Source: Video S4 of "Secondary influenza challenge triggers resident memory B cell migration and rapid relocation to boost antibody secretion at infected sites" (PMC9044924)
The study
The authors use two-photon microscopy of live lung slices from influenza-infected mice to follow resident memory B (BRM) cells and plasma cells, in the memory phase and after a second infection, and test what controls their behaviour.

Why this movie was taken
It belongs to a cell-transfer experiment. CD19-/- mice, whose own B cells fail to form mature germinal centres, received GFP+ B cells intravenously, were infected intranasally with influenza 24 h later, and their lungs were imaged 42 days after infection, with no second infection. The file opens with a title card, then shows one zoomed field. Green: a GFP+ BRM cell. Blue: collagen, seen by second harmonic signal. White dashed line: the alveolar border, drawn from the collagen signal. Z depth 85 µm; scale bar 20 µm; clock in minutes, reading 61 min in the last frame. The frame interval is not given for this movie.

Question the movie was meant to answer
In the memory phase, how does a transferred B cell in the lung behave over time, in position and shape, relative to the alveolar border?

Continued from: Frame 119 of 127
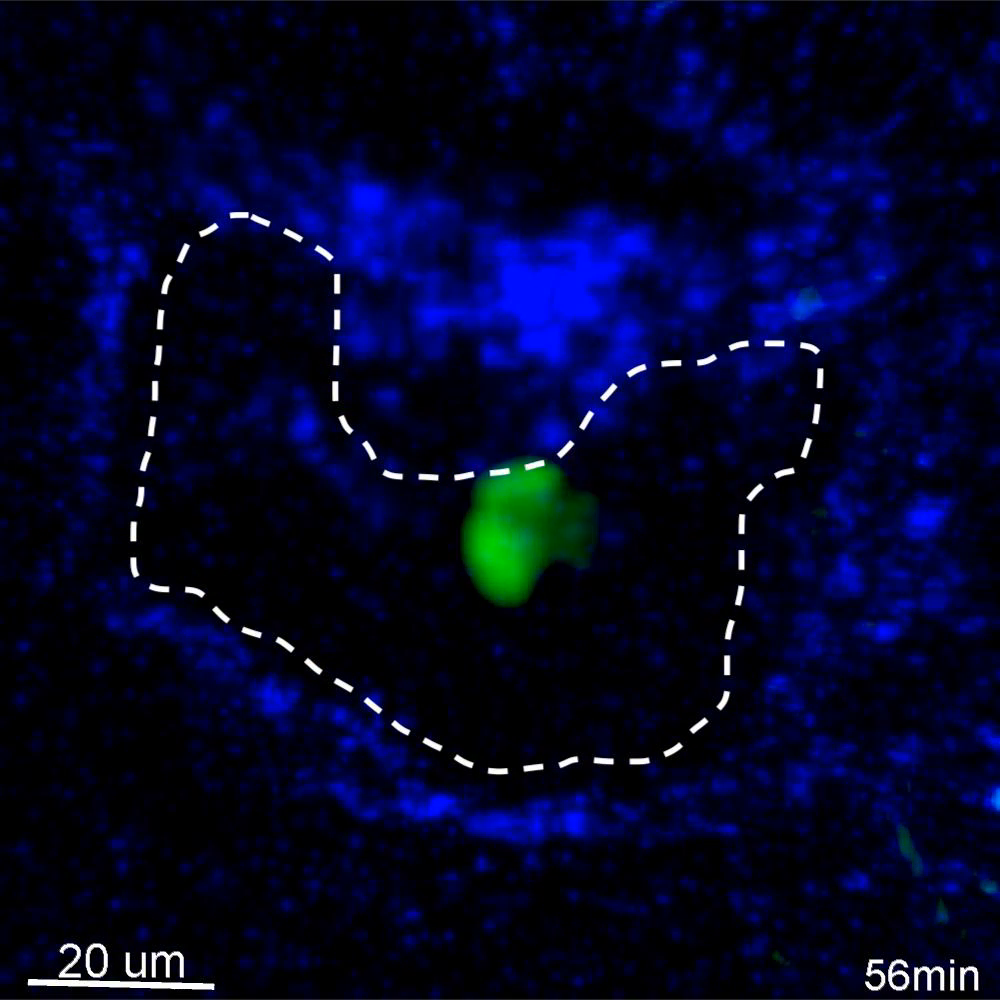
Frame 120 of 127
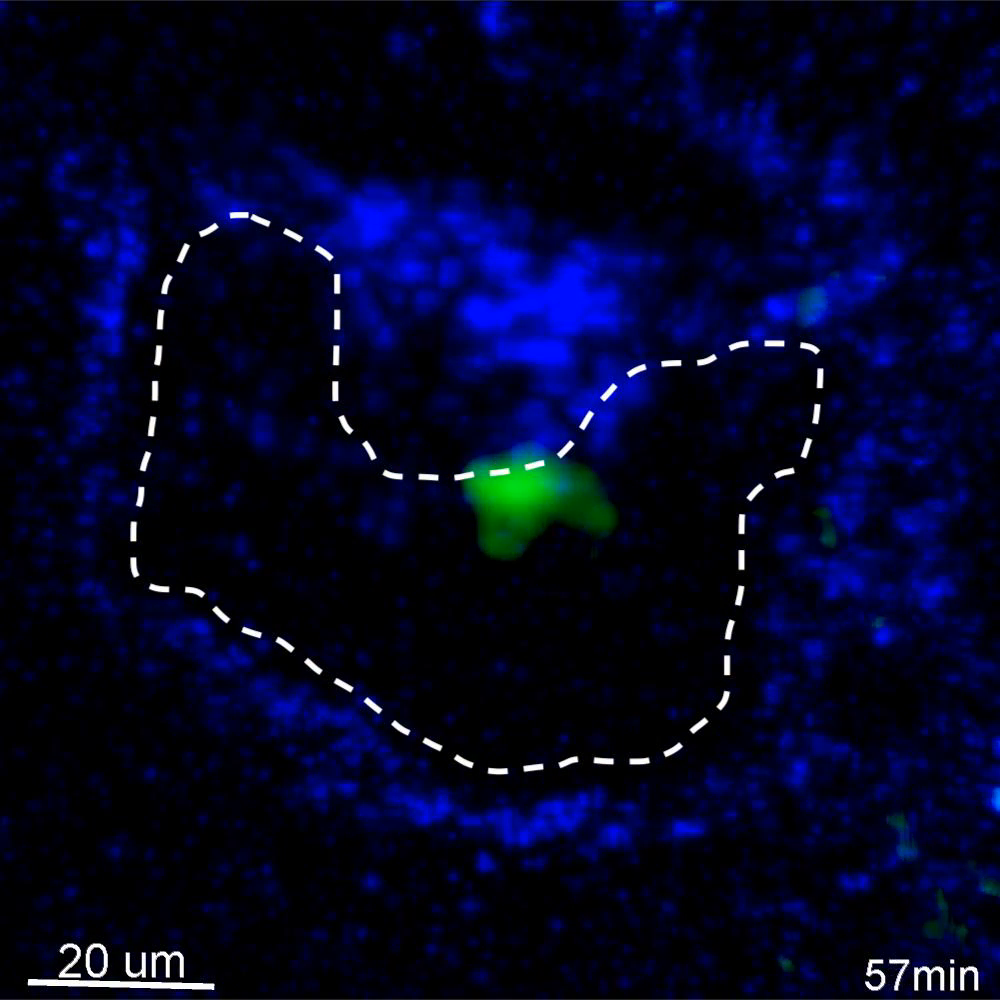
The donor B cell's far arm recoils or leaves the imaged depth, and its visible contents now sit at the alveolar border, so the second crossing may be starting to reverse. Within one frame, about half a minute, the tip withdraws roughly 5 µm, and the brightest part of the cell, probably its thickest, shifts from the far end of the arm to the border. The collagen patch does not shift the same way, so drift is an unlikely cause. Myosin contraction in the old front could drive this fast recoil. Total GFP drops by a further fifth, however, to about half its 55 min level, so part of the arm may instead have tipped out of view.

The flank lobe survives, reaching about 2 µm farther sideways and becoming more distinct, so it is more likely a true protrusion than a brief fluctuation. The cell now spreads along the border with two dim legs on the airspace side, while its wall-facing edge creeps about 1 µm more into the tissue. Nearly nine tenths of the outline is still past the line, and no front has clearly won, but the cell again keeps to the same site.

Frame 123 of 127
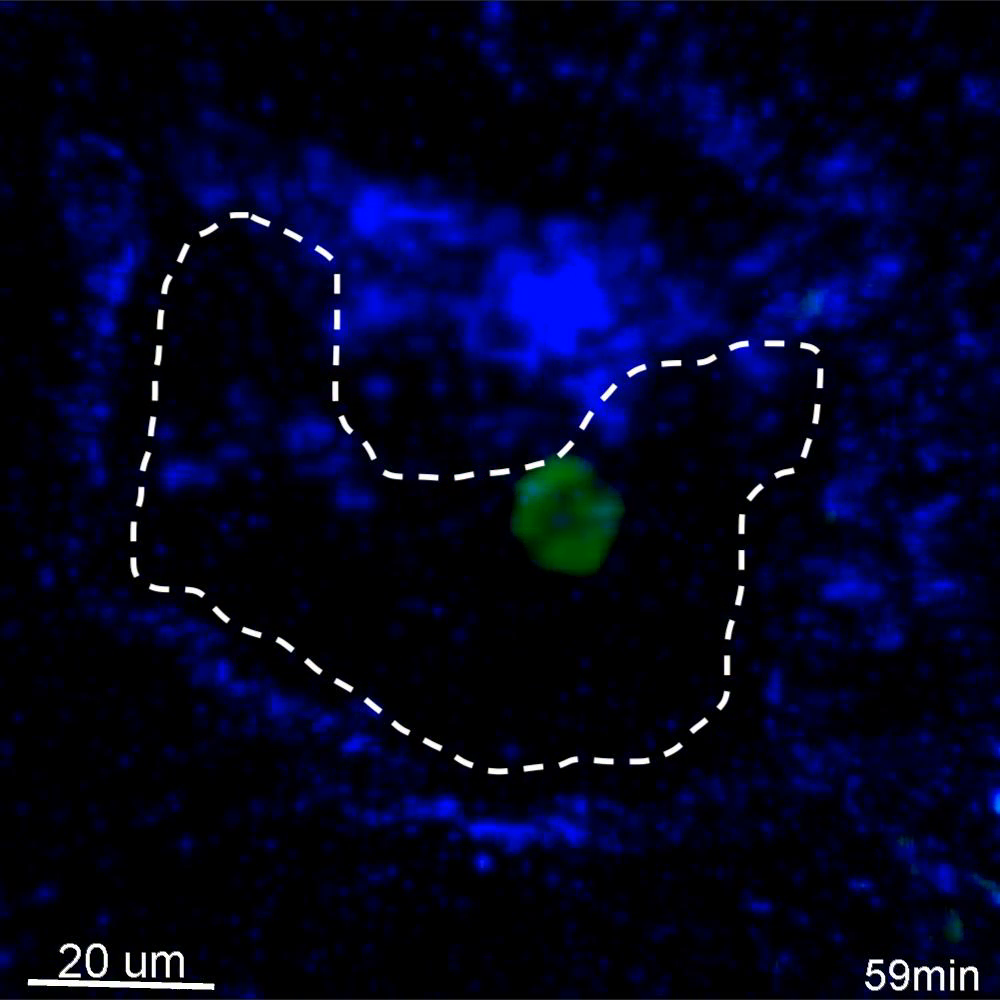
The donor B cell slides along the airspace side of the alveolar border toward its flank lobe, while most of its body drops out of view. By 58 min it has absorbed the older leg, and the flank lobe grows a thin, beaded strand about 3–4 µm long. The opposite side withdraws about 5 µm in all, step by step, and the wall-facing edge drops back to the line. The reversal of the second crossing that seemed possible at 57 min therefore stalled. Myosin probably pulled in the losing leg and rear as actin held the new front.

Over the same minute total GFP halves and the outline shrinks by about 40%, with collagen unchanged, so the cell has probably tilted, thinned or moved to another depth. Then, within about half a minute, the small remaining wedge becomes an evenly dim disc 12–13 µm across, its outline about half as large again, with no change in total GFP and its strand gone. The visible part has thus spread or a different slice has come into view; the darker centre fits a thin or off-focus middle. Stress or GFP leakage is also possible. The cell still touches the border close to its usual crossing site.

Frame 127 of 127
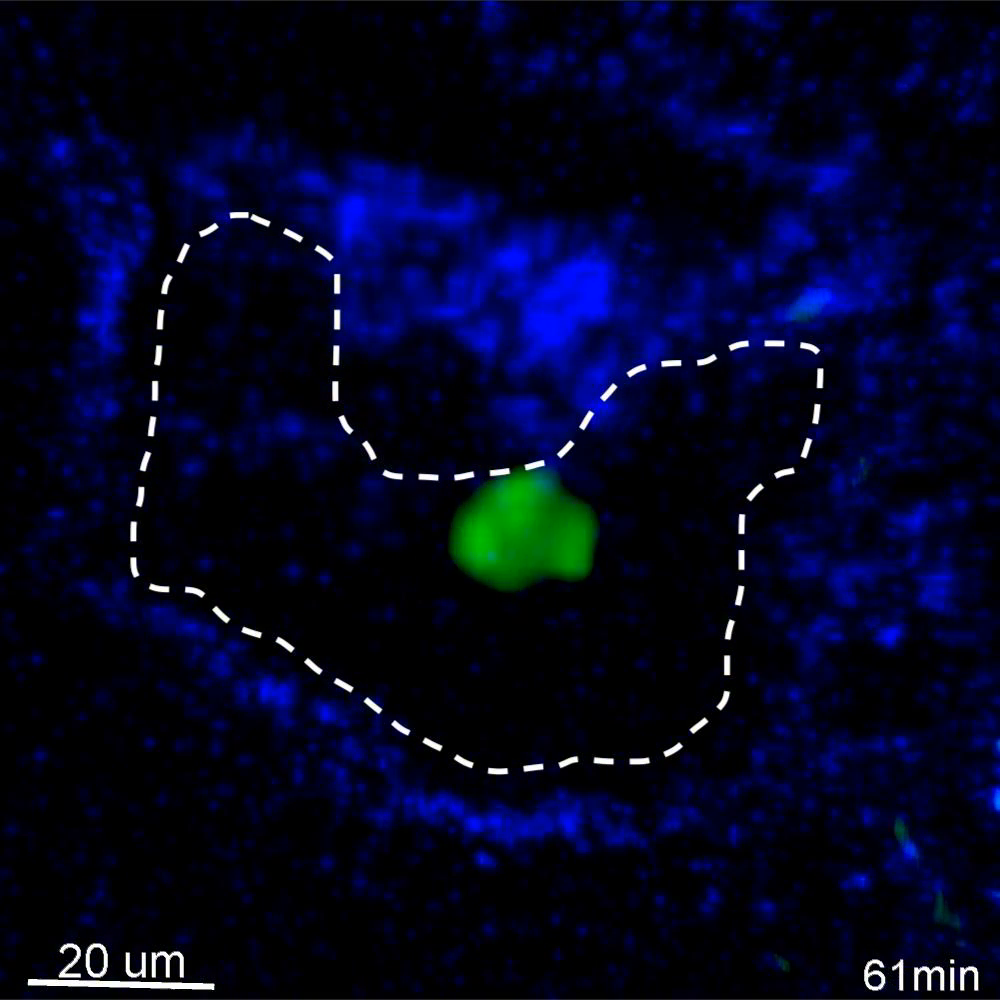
The donor B cell abandons its latest sideways advance and gathers again beside the alveolar border, ending the hour close to where it has repeatedly crossed. At 60 min the dim disc opens into a crescent, then into three lobes joined by a thin middle. The border lobe keeps at or close to the line. A faint leg becomes the brightest lobe by 61 min, and its side of the cell gains about 6–7 µm along the border while the opposite edge withdraws 2–3 µm. The gaps then fill, leaving a compact body about 16 by 13 µm on the airspace side. Actin probably extended the new lobe as myosin drew in the others.

Total GFP rises about fourfold within roughly a minute, back to about 70% of its 54 min level. Leaked GFP could not return this way, so the leakage I raised at 59 min is unlikely; thinning or a depth change fits better.

Over 61 min this one cell patrols locally, travelling about 160 µm in all for a net shift near 19 µm, with constant shape change and two crossings, of which only the first was followed by a partial return. Whether it entered the airspace or followed an unseen wall, and what it sampled, remain unresolved.

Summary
A donor B cell, probably a BRM cell, patrols a small stretch of alveolar wall six weeks after influenza. It crawls by changing shape: actin probably extends competing fronts, while myosin retracts the losers and pulls the body along. At 0 min the cell lies in the tissue spur beside dense collagen. From about 5 to 22 min it repeatedly probes past the alveolar border and withdraws, at 7 and 14–16 min with over half its outline, and by 26 min it has spread back into the tissue. From 28 min it makes a sustained advance. Nearly all its visible outline is past the border at 32 min, with a thin tail still there, and all of it by 33 min. It reaches back at 34 min, partly re-enters the tissue by 37 min, and straddles the border from about 43 to 50 min. A new arm grows by 54 min and the body follows at 55 min. Much of its GFP drops out of view during both crossings and partly returns. Only the first crossing is followed by a return, and that is partial. The cell ends compact at 61 min, past the border but beside its usual crossing site.

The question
The movie answers the question clearly for this one cell's behaviour, but only partly for its location and meaning. The cell is motile, averaging about 2.6 µm/min with shape change included, yet covers about 160 µm for a net shift of about 19 µm, one cell length. It starts on the tissue side, gathers at the border (frame 63, 22 min), lies almost wholly past it (frame 80, 32 min), extends an arm across again (frame 115, 54 min) and finishes on the airspace side (frame 127, 61 min). Confinement fits the study's wider memory-phase movie (Video S2), where most tracked alveolar cells also stay local and a few travel farther. The line is fixed while the collagen drifts about 2 µm, and the cell's GFP falls as it passes the line although collagen stays bright. The cell therefore probably thins or changes depth there, so airspace entry cannot be told from crawling on an unseen wall. One cell cannot represent the population, and GFP does not prove BRM identity.

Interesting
1. The cell's long advances at 16, 31 and 54 min begin within a few micrometres of the same border site, although shorter probes at 8 and 23 min emerge about 6 µm along. This could mark a gap, a favoured adhesion or a local chemokine source. I am fairly sure of the reuse, but not of its cause. Labelling epithelium and basement membrane in 3D, and blocking integrins or chemokine receptors, would help to separate these.

2. The cell often grows two or more protrusions before one wins, as at 23–24 and 52–54 min. Competing fronts could let it sample several directions before choosing one. I am confident of the competition, less so of its purpose. Actin and myosin reporters, with ROCK or Arp2/3 inhibition, would test the mechanism.

3. The cell's total GFP falls by about half around 32 min and to about a fifth of its 54 min level by 60 min, when it is a dim disc and then thin lobes, and recovers to about 70% by 61 min. It may have flattened on a surface, perhaps to sample antigen, or slid along a sloping wall out of the imaged depth. I am fairly sure of a thickness or depth change and unsure of any sampling. Faster, deeper z-stacks with a membrane dye and a calcium reporter would test both.

